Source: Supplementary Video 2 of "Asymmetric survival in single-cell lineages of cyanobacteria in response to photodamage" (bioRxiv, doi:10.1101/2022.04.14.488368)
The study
The authors grow the cyanobacterium Synechococcus sp. PCC 7002 in a single layer on an agarose pad under red growth light at 37 °C, give pulses of UV-A light (395 nm) of different strength and duration, and follow single cells and their descendants by time-lapse microscopy.

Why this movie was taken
It is the high-irradiation condition (about 19.7 mW for 2 s), used as one of two controls. Wild type and Δcpc, a mutant lacking the cpcB-F operon that encodes part of the phycobilisome rods (light-harvesting antenna), are mixed on the same pad; Δcpc cells are dimmer in the phycobilisome channel at the start. Left: brightfield. Middle: chlorophyll fluorescence. Right: phycobilisome fluorescence. Colour shows intensity, scaled in each channel to the maximum of the movie. Images were taken every 30 min; the caption places the pulse at frame 19. No clock or scale bar is visible in the frames supplied.

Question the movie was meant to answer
What do growth, division and the two fluorescence signals do before and after a strong UV-A pulse, and do the two strains differ?

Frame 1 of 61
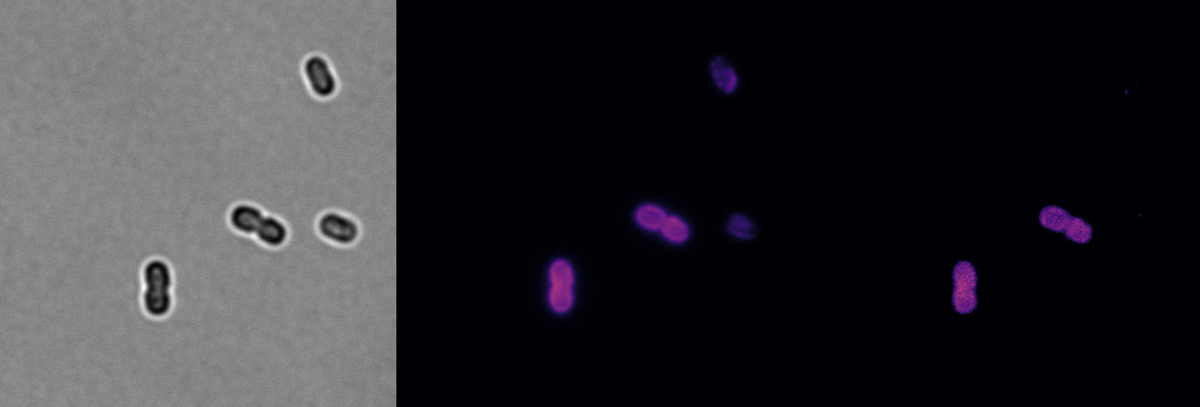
These Synechococcus cells live by photosynthesis. Phycobilisomes sit on the thylakoid membranes, where phycocyanin rods absorb orange-red light and pass its energy through an allophycocyanin core to the chlorophyll-containing photosystems. The red growth light therefore depends heavily on this antenna in wild type, while Δcpc, without its rods, must rely more on the core and on chlorophyll itself. Cells grow by elongating, then pinch at the middle to divide. The UV-A pulse, about 9 h away at frame 19, will test whether strong short-wavelength light damages this machinery, stops growth or uncouples the antenna, and whether losing the rods changes the outcome.

For now the cells are unstressed founders. Two are probably wild type, since their phycobilisome signal fills the cell; both are dividing, one with a shallow waist and the other constricted almost into two daughters. The two shorter cells without constrictions are probably Δcpc, being almost undetectable in the phycobilisome channel at this scaling. Their chlorophyll signal is also weaker and uneven, which could mean less chlorophyll, less energy reaching it, or less antenna emission leaking into that channel. With two cells per strain at different cycle stages, their size difference says little about growth rate.

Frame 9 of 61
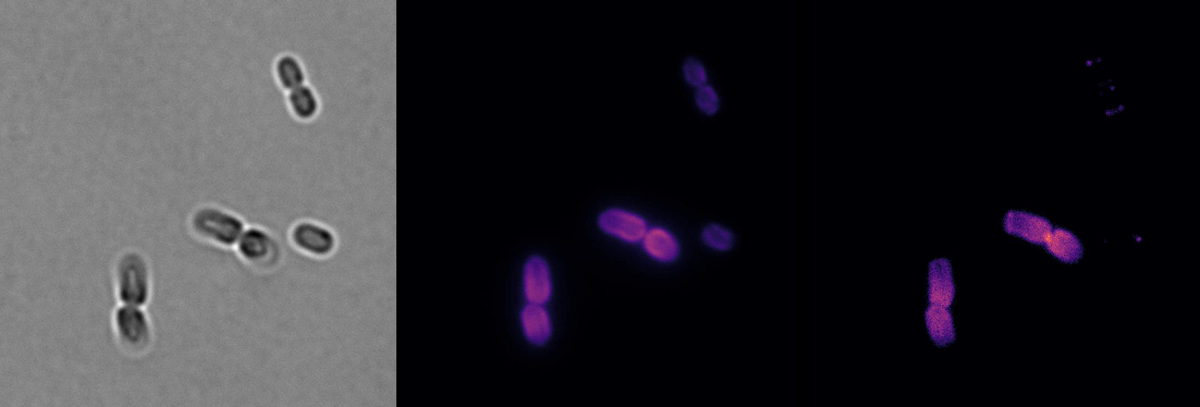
Before any UV-A, both strains are growing, and the founders differ as individuals as much as by strain. Over about 4 h the shallow-waisted wild-type cell has closed its septum, leaving two daughters end to end and about 1.7 times their combined starting length. The other wild-type pair has also elongated but stays attached, its daughters growing unequally. Their blurred ends suggest that growing cells, held at the shared pole and confined by agarose, are tilting out of the focal plane, so their true lengths may be greater.

One Δcpc cell has lengthened by a similar factor, also about 1.7, and pinched deeply at midcell, so losing the rods prevents neither growth nor division. Its outlined area gains somewhat less, about 1.5-fold against 1.6 to 1.8 in wild type. The other Δcpc cell has barely grown. Poorer capture of red light could explain slower growth, but this spread within one strain means two cells cannot establish it.

The wild-type chlorophyll and phycobilisome signals dip and then recover, with phycobilisome emission strongest at one pair's junction. Tilt probably contributes by stacking more thylakoid along the optical path, so this need not mean extra antenna. Faint specks along Δcpc edges could be residual core emission or threshold noise.

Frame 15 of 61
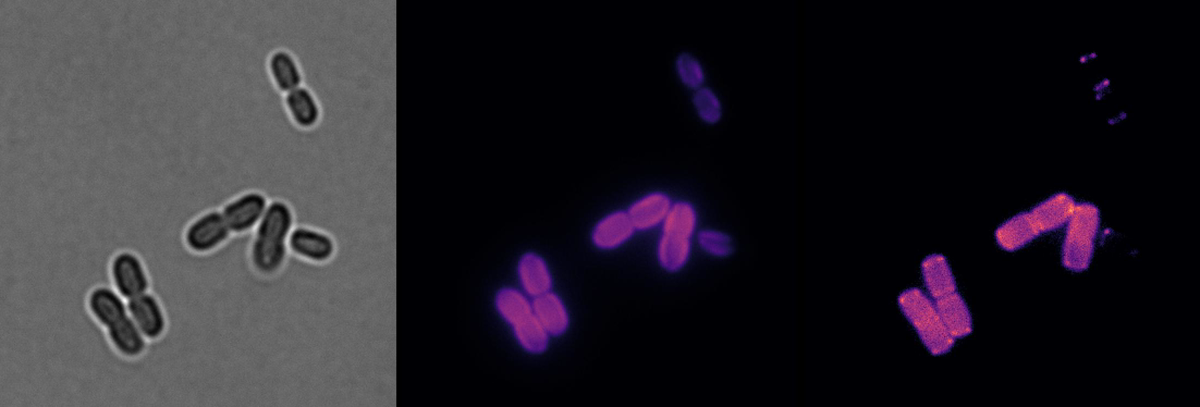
Wild-type cells have entered another round of division before any UV-A, confirming that they are actively cycling. Over about 3 h both pairs nearly double their outlined area. One daughter in the first pair has constricted deeply, with phycobilisome signal thinning at its septum, and its sister is pinching. In the central pair one daughter is well constricted and the other has a shallow waist. Each pair swung abruptly into a folded arrangement within a single 30-min interval, the outer pair about 1.5 h before the central one, probably because growth strain was released as their shared wall partly gave way.

Folding lays the cells flat and sharp except for one central daughter, whose outer end stays slightly dim and blurred while it settles. The broad phycobilisome gradient toward the central junction fades elsewhere, supporting tilt as its main cause. Foci at wild-type cell corners probably mark thylakoid viewed edge-on or locally concentrated.

A growth gap now opens between strains. The Δcpc pair has gained about a quarter in length and area, and its neighbour only slightly, without a clear constriction. Their specks now recur at poles and the junction, so random noise no longer explains them; residual core emission is plausible.

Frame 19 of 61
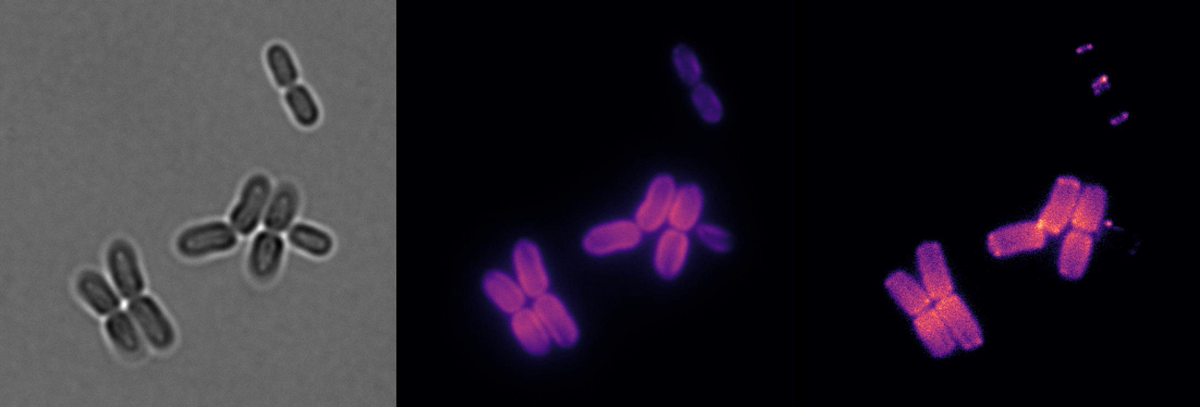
The wild-type cells complete this round of division just as the pulse falls due, so eight well-defined cells now stand where two dividing founders began. Over 2 h the remaining septa close, and phycobilisome signal breaks at each new boundary, as thylakoids and antenna are partitioned between daughters. The daughters then pivot about their shared poles: one quartet splays into a cross, while in the other a daughter swings alongside its cousin. Continued elongation against agarose and partly joined walls probably drives this.

In the cross, the phycobilisome gradient toward the junction returns as the outer ends blur, so renewed tilt explains it better than antenna redistribution.

The Δcpc pair lengthens slightly and stays joined; its neighbour barely changes, so the growth gap persists without UV-A.

No strain shows an abrupt loss or surge of either signal. Whether this image precedes or follows the pulse is unclear, so it serves best as a baseline, not as evidence of UV-A resistance.

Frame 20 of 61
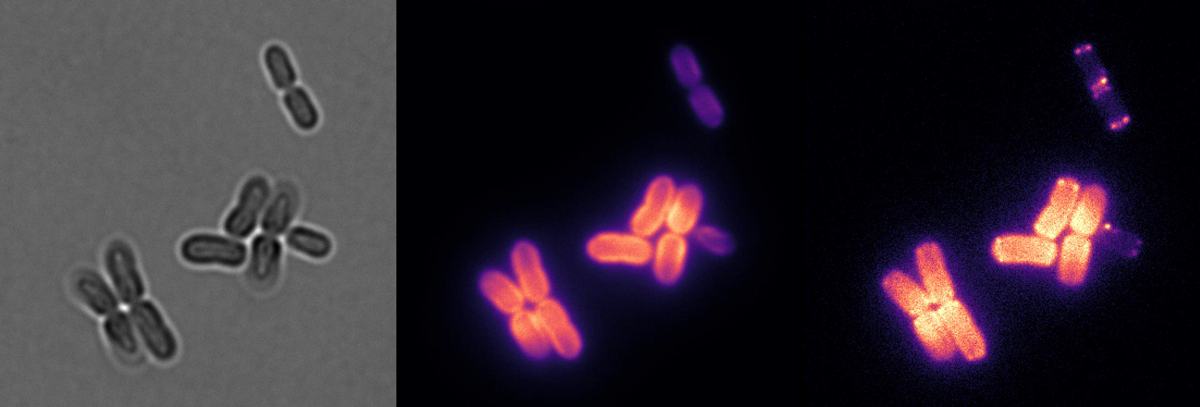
The wild-type cells now release much more absorbed energy as fluorescence, most likely because the UV-A pulse has landed. Within 30 min phycobilisome and chlorophyll signals each rise about 1.7-fold across the eight cells. New pigment could hardly accumulate so fast when the cells enlarge by under a tenth, and tilt cannot explain it because the flattest cells brighten too. Frame 19 therefore probably preceded the pulse.

UV-A is known to damage photosystem II; in one model its manganese cluster absorbs the ultraviolet light and fails first (PMC4642293). Blocked photochemistry would raise chlorophyll emission, and poorer transfer out of the antenna would raise phycobilisome emission. Antenna emission leaking into the chlorophyll channel could mimic part of this.

In the isolated Δcpc pair chlorophyll brightens less, by about a third, while phycobilisome signal now faintly fills the cells between brighter polar and junctional foci. That suggests residual cores respond too, and that rods amplify the response.

No cell lyses or shrinks. Both strains still enlarge at their earlier pace over this interval, and one wild-type daughter pivots away from its sister. Either the pulse fell late in the interval or growth does not stop at once.

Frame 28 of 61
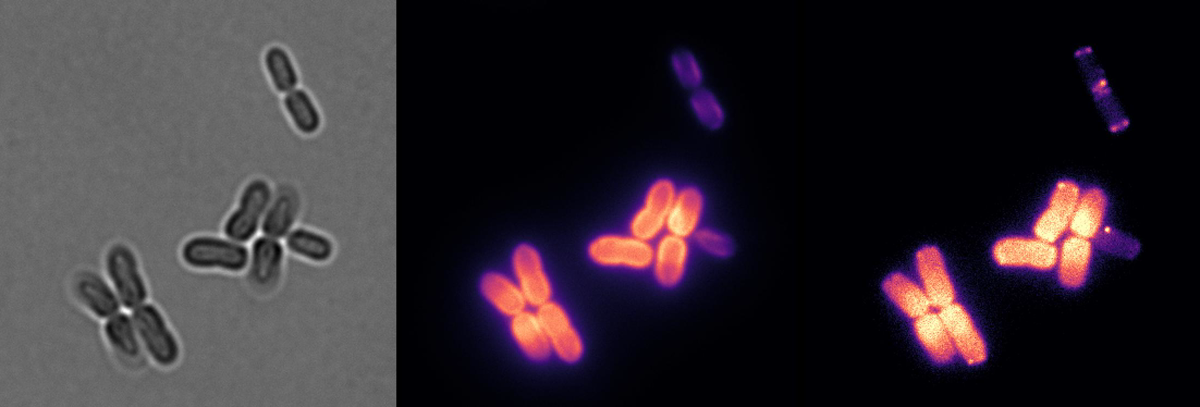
Growth and division have stopped in both strains, and the wild-type antenna has not recovered. Before the pulse, about 4 h was enough for one dividing wild-type pair to lengthen roughly 1.7-fold; over a similar time now, all eight cells keep their length and no septum forms. Cells already waisted at midcell do not constrict further, suggesting that division has stalled partway. Pivoting has stopped too, so the movement at frame 20 was probably leftover growth or strain release around the pulse.

Wild-type phycobilisome emission stays high, creeping up by a few per cent, while chlorophyll emission holds near its raised level. Photosystem II repair, which replaces damaged D1 protein, often acts within hours; persistent emission suggests that repair is failing or that antenna coupling remains lost. Without usable photosynthetic energy, growth would stall, though oxidative or DNA damage could also block it.

The isolated Δcpc pair stops just as clearly. It had gained about 40% in area over the 4 h before the pulse, then stays constant from about 30 min after frame 20. Its arrest therefore does not depend on phycocyanin rods. Its chlorophyll and polar foci dim slightly, while the Δcpc cell touching wild type holds its chlorophyll signal. All cells remain intact, so this is arrest without visible lysis.

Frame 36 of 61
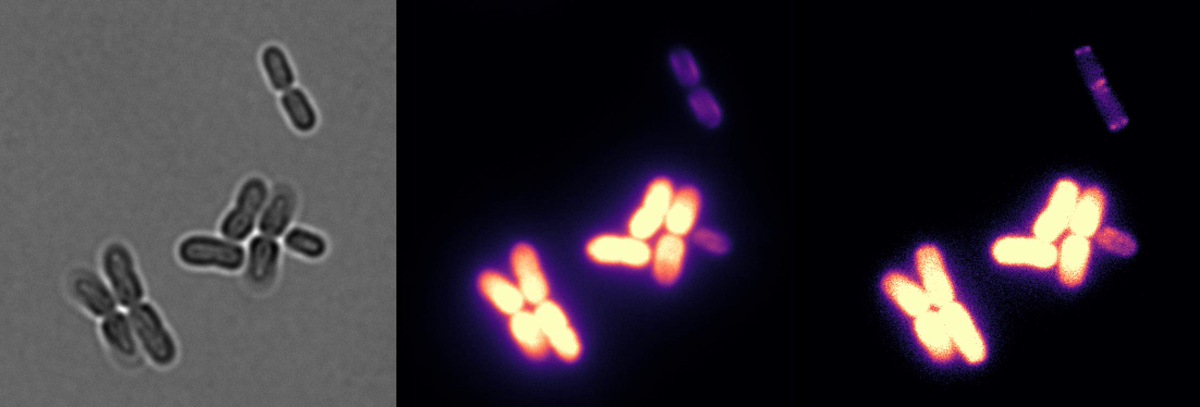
A Δcpc cell is the first to collapse, about 8 to 8.5 h after the pulse, while wild type enters a second, slower rise in fluorescence. In the last 30 min the Δcpc cell touching wild type shortens by about an eighth, loses nearly a fifth of its outlined area and darkens in brightfield, as expected if turgor is lost through a leaky membrane. Over the preceding hours both its signals had climbed. At collapse its chlorophyll begins to fall while its phycobilisome-channel signal jumps, replacing its focus with a diffuse fill. Released cores could explain this; neighbours' glow probably adds to it.

Wild-type signals climb without elongation or further constriction, and chlorophyll emission accelerates over the last 2 h. The cells brighten at different times, suggesting that each fails at its own pace. A stable block of photosystem II would explain a raised plateau but not this late climb. Progressive detachment of phycobilisomes fits better, with antenna emission perhaps leaking into the chlorophyll channel; new pigment in arrested cells is possible but less likely. The thylakoid-rich rim in the chlorophyll signal fades before the display saturates, hinting at membrane disorganisation or freed antenna in the cytoplasm.

The isolated Δcpc pair barely brightens, and its polar foci weaken. Rods may strengthen the late rise, but the touching cell shows that a cell can fail without them.

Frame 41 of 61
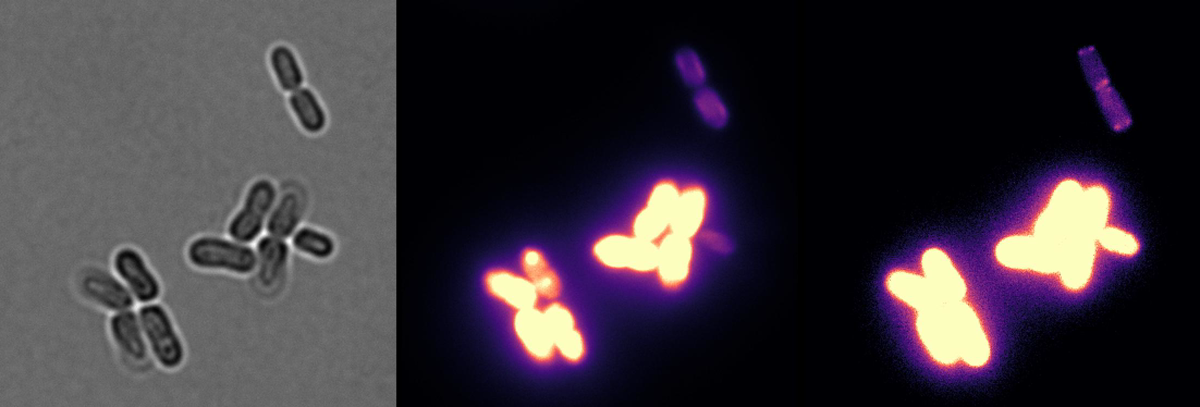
The first wild-type cell now collapses abruptly, about 10 h after the pulse and some 2 h after the Δcpc cell beside the central quartet, so slow photosynthetic failure can end in loss of cell integrity in both strains. Several wild-type cells first swell slightly, by about 4 to 7% in area, although division stays stalled; water entering cells that can no longer regulate their contents is plausible. Then, within 30 min, one daughter in the outer quartet loses about a fifth of its area and darkens in brightfield, while its near-uniform chlorophyll signal drops to two or three bright patches. Shrinkage probably means lost turgor through a leaky membrane, with thylakoids breaking down or clumping. Its phycobilisome signal stays saturated, so the two emissions have separated, as detached antenna would predict, though a modest phycobilisome loss would be hidden. A sister gains a dark spot near one pole, perhaps an early sign of damage. Most other wild-type cells keep brightening until the chlorophyll display saturates.

The collapsed Δcpc cell climbs almost to saturation in the phycobilisome channel while its chlorophyll dims. Its sharp outline makes neighbours' glow alone unlikely. It brightens first on the wild-type side, which would fit entry of leaked phycobiliprotein, but the filling began at its own collapse, before any wild-type cell had collapsed, so its own freed cores are the simpler explanation. The isolated Δcpc pair stays dim.

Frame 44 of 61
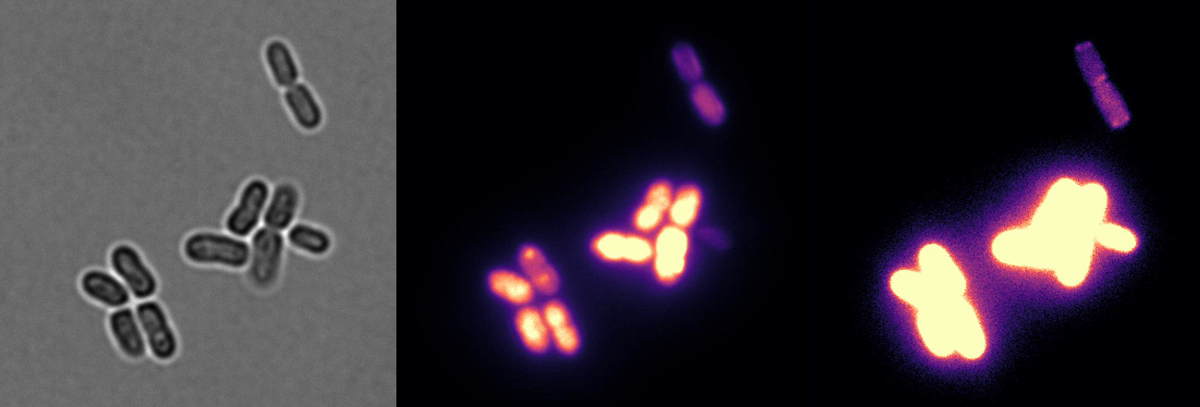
Collapse now overtakes most of the wild-type group. Within the first 30 min one outer and one central daughter, both lying flat, shorten and darken together. Two tilted outer and central cells then drop into focus and darken, and a last outer daughter shortens by about a fifth in the final 30 min. Six of the eight wild-type cells have now collapsed within about 2 h of one another, which points to a shared clock set by the pulse with small differences between cells. Loss of turgor would let tilted cells relax flat against the agarose; nothing here suggests renewed growth.

Chlorophyll emission falls as cells collapse, throughout the outer quartet and more slowly in the central one, where one waisted daughter leads. The tilted central daughter has not collapsed and stays brightest. The first cell's bright patches fade too, so pigment is probably being bleached or broken down after the membranes clump. Phycobilisome emission stays saturated, consistent with antenna proteins outlasting chlorophyll function. Saturation could hide a decline, however, and less antenna leakage could then explain part of the chlorophyll-channel drop.

The touching Δcpc cell keeps its phycobilisome-channel signal as its chlorophyll fades further. The isolated pair stays intact, but its foci become more diffuse, perhaps as residual cores disperse. Its daughter nearer wild type now brightens in both channels, chlorophyll by about a third, so a late rise has begun there while wild-type chlorophyll is falling.

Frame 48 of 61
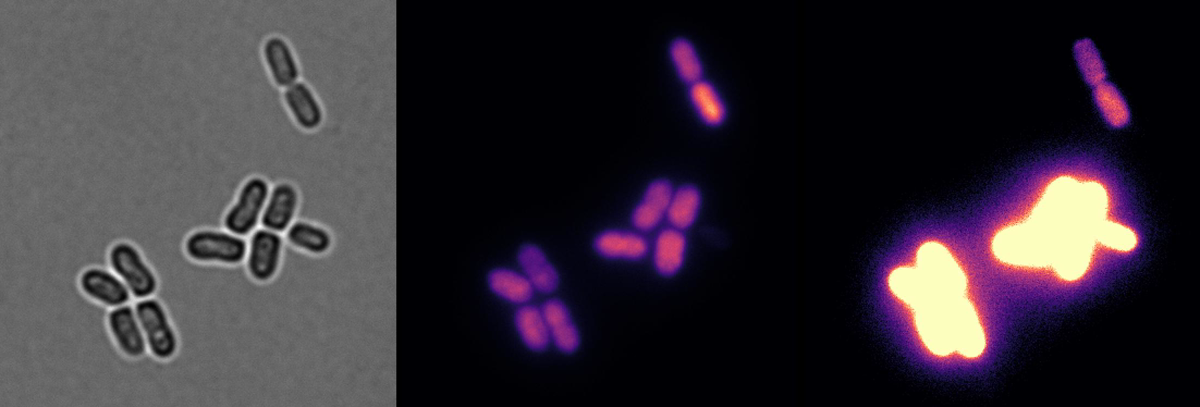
The last wild-type cells collapse and chlorophyll emission fails in all eight, while the isolated Δcpc pair brightens steeply and swells. The tilted central daughter drops into focus, shortens and darkens within the first 30 min, and the last central daughter, lying flat, shortens about 1 h later. Over 2 h wild-type chlorophyll signal falls by half or more in both quartets, and bright patches give way to a dim, nearly even fill, as expected if thylakoids disorganise and pigment is bleached or degraded. The two late cells remain among the brightest, so chlorophyll loss follows the order of collapse. Wild-type phycobilisome signal stays saturated, hiding any modest loss.

In the Δcpc pair both signals climb, most strongly in the daughter nearer wild type, whose chlorophyll peaks in the last hour and now outshines theirs. Neighbour glow cannot explain this, because wild-type chlorophyll is dimming. Delayed photosystem damage and core uncoupling are plausible. Both daughters also lengthen by a few per cent and turn paler in brightfield after many hours at constant size. With no septum forming, swelling by water uptake is likelier than resumed growth, and it resembles the slight swelling of wild-type cells before they collapsed. The touching Δcpc cell has almost no chlorophyll signal left.

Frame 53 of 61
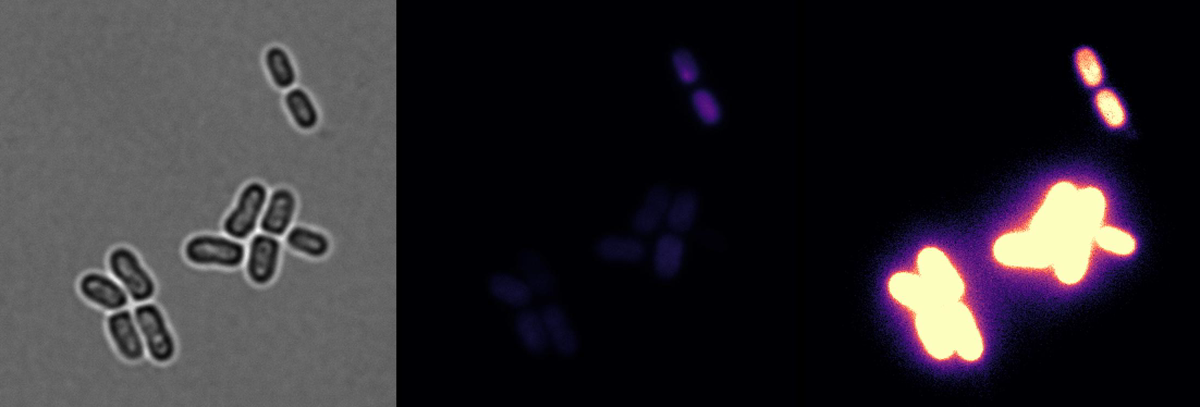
The isolated Δcpc pair now collapses too, several hours after its rodless neighbour and after all the wild-type cells. About 15 h after the pulse the outer daughter loses a quarter of its area within 30 min; the daughter nearer wild type follows in the next 30 min, and the gap at their junction widens, as expected if turgor is lost through leaky membranes. Because one Δcpc cell collapsed before any wild-type cell and two collapsed after, loss of rods alone does not set the timing here. The outer daughter's chlorophyll shrinks to a patch near the junction, echoing the first wild-type collapse.

Both daughters then lose chlorophyll signal while phycobilisome signal climbs nearly to saturation, each quickening at its own collapse, as the touching cell's did. Since this pair lies apart from wild type, residual cores no longer passing energy to chlorophyll explain the shared pattern best; phycobiliprotein that leaked from wild type and reached permeable cells remains possible.

Wild-type chlorophyll fades steadily almost to nothing over 2.5 h, in much the same cell order as before, which suggests continuing pigment breakdown or bleaching inside cells whose outlines persist. Their phycobilisome signal remains saturated, though the surrounding glow weakens slightly, hinting at an early decline. No cell resumes growth or division.

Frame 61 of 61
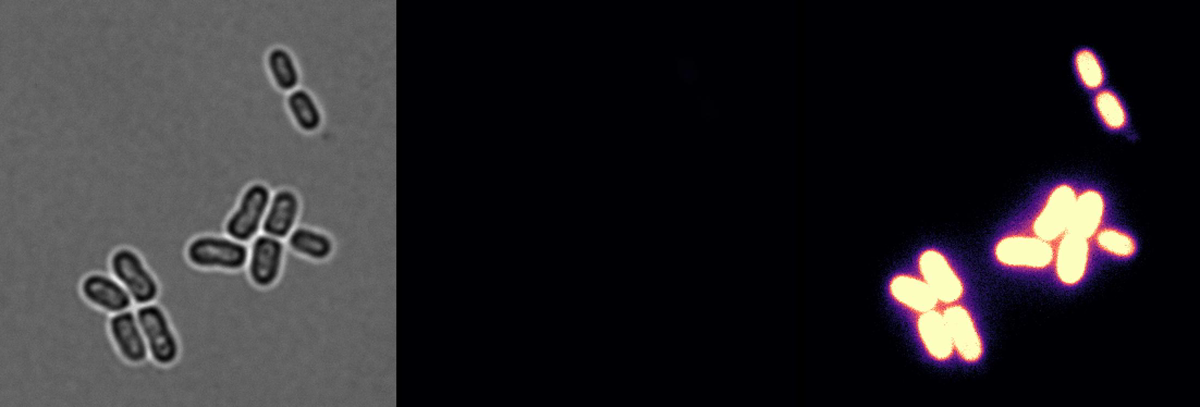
Both strains end as shrunken but intact-looking shells that have lost detectable chlorophyll emission but still hold fluorescent antenna protein. Wild-type chlorophyll disappears over about 2.5 h and the Δcpc pair's about 1 h later, roughly 21 h after the pulse. Continued bleaching or breakdown of pigment in failed thylakoids would explain this, although residual chlorophyll could lie below the display's range.

Wild-type phycobilisome emission now clearly declines: its surrounding glow contracts, dark gaps reopen between cells, and one outer daughter begins to speckle below saturation. Degradation, bleaching or leakage of phycobiliprotein are all possible. The isolated Δcpc pair instead fills to saturation, its outer daughter catching up with its sister, as freed cores or uptake of leaked wild-type protein would predict; this movie cannot fully separate them.

Outlines hold without further collapse, growth or division, so the arrest looks terminal. The strains share this fate, and their timing overlaps: one Δcpc cell failed before any wild-type cell and the other two failed after them all.

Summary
These cyanobacteria harvest red light with phycobilisomes, pass the energy to chlorophyll in the photosystems, and use the products to elongate and divide. From 0 to 9 h, two dividing wild-type founders became eight cells. One Δcpc cell more than doubled into a joined pair and the other barely grew. By 9.5 h, just after the probable pulse, both wild-type signals had jumped about 1.7-fold, too fast for new pigment, so absorbed energy was probably no longer reaching photochemistry. By about 10 h growth had stopped in both strains. Wild-type emission rose again from about 14 to 15 h, consistent with progressive antenna detachment. The Δcpc cell touching wild type collapsed first, at about 17.5 h. The first wild-type cell followed at about 19.5 h and the other seven by 23 h, with chlorophyll fading while phycobilisome signal stayed saturated, declining visibly only near the end. The isolated Δcpc pair brightened and swelled, collapsed at 24 to 24.5 h, and lost its chlorophyll emission by about 29.5 h. At 30 h, the cells kept their outlines and phycobilisome-channel fluorescence but had no detectable chlorophyll signal.

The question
The movie answers this partly. Before the pulse, both strains grew, wild type faster overall, about fourfold in area against a little over twofold for the faster Δcpc cell (frames 1 to 19). Afterwards both arrested without recovery (frames 21 to 61); the steadily growing Δcpc pair stopped as sharply as wild type. In the companion low-irradiation movie both strains kept growing past the same frame, so the arrest belongs to the strong pulse. Wild-type signals rose together, then chlorophyll emission fell to nothing while phycobilisome emission persisted (frames 20, 36, 44, 61). The Δcpc pair responded more weakly at first, but ended the same way. The strains differ clearly in growth rate and early signal size, not final fate. Timing of collapse does not separate them, because Δcpc cells were both first and last. Few cells and display saturation limit the comparison; antenna uncoupling and cell death are inferred, not measured.

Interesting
First, every Δcpc cell filled with phycobilisome-channel signal as it collapsed, the touching one from frame 36 and the isolated pair from frames 49 and 50. The touching cell began before any wild-type cell collapsed, and the pair lies apart, so the cells' own freed cores are likelier than protein leaked from wild type. Confidence is moderate. Emission spectra and tagged wild-type CpcB, with Δcpc alone, near or touching wild type, would separate these.

Second, residual Δcpc signal sat at poles and the cell junction before the pulse (frame 19), then became diffuse (frames 44 to 61). Similar foci appear in growing Δcpc cells of the low-irradiation movie, so they are not damage. Cores may gather there and disperse as membranes fail. The relocation is fairly clear, its cause uncertain. Tagged ApcA, high-resolution imaging and fluorescence lifetimes could test it.

Third, cells failed one by one, 8 to 15 h after a 2 s pulse, several swelling slightly before shrinking within 30 min. Energy failure could let water in before the membrane gives way; cell-cycle stage or repair capacity could set the delay. Asynchrony is clear, its cause speculative. Many tracked cells, a membrane-integrity dye, photosystem II yield and lower imaging exposure would test this.

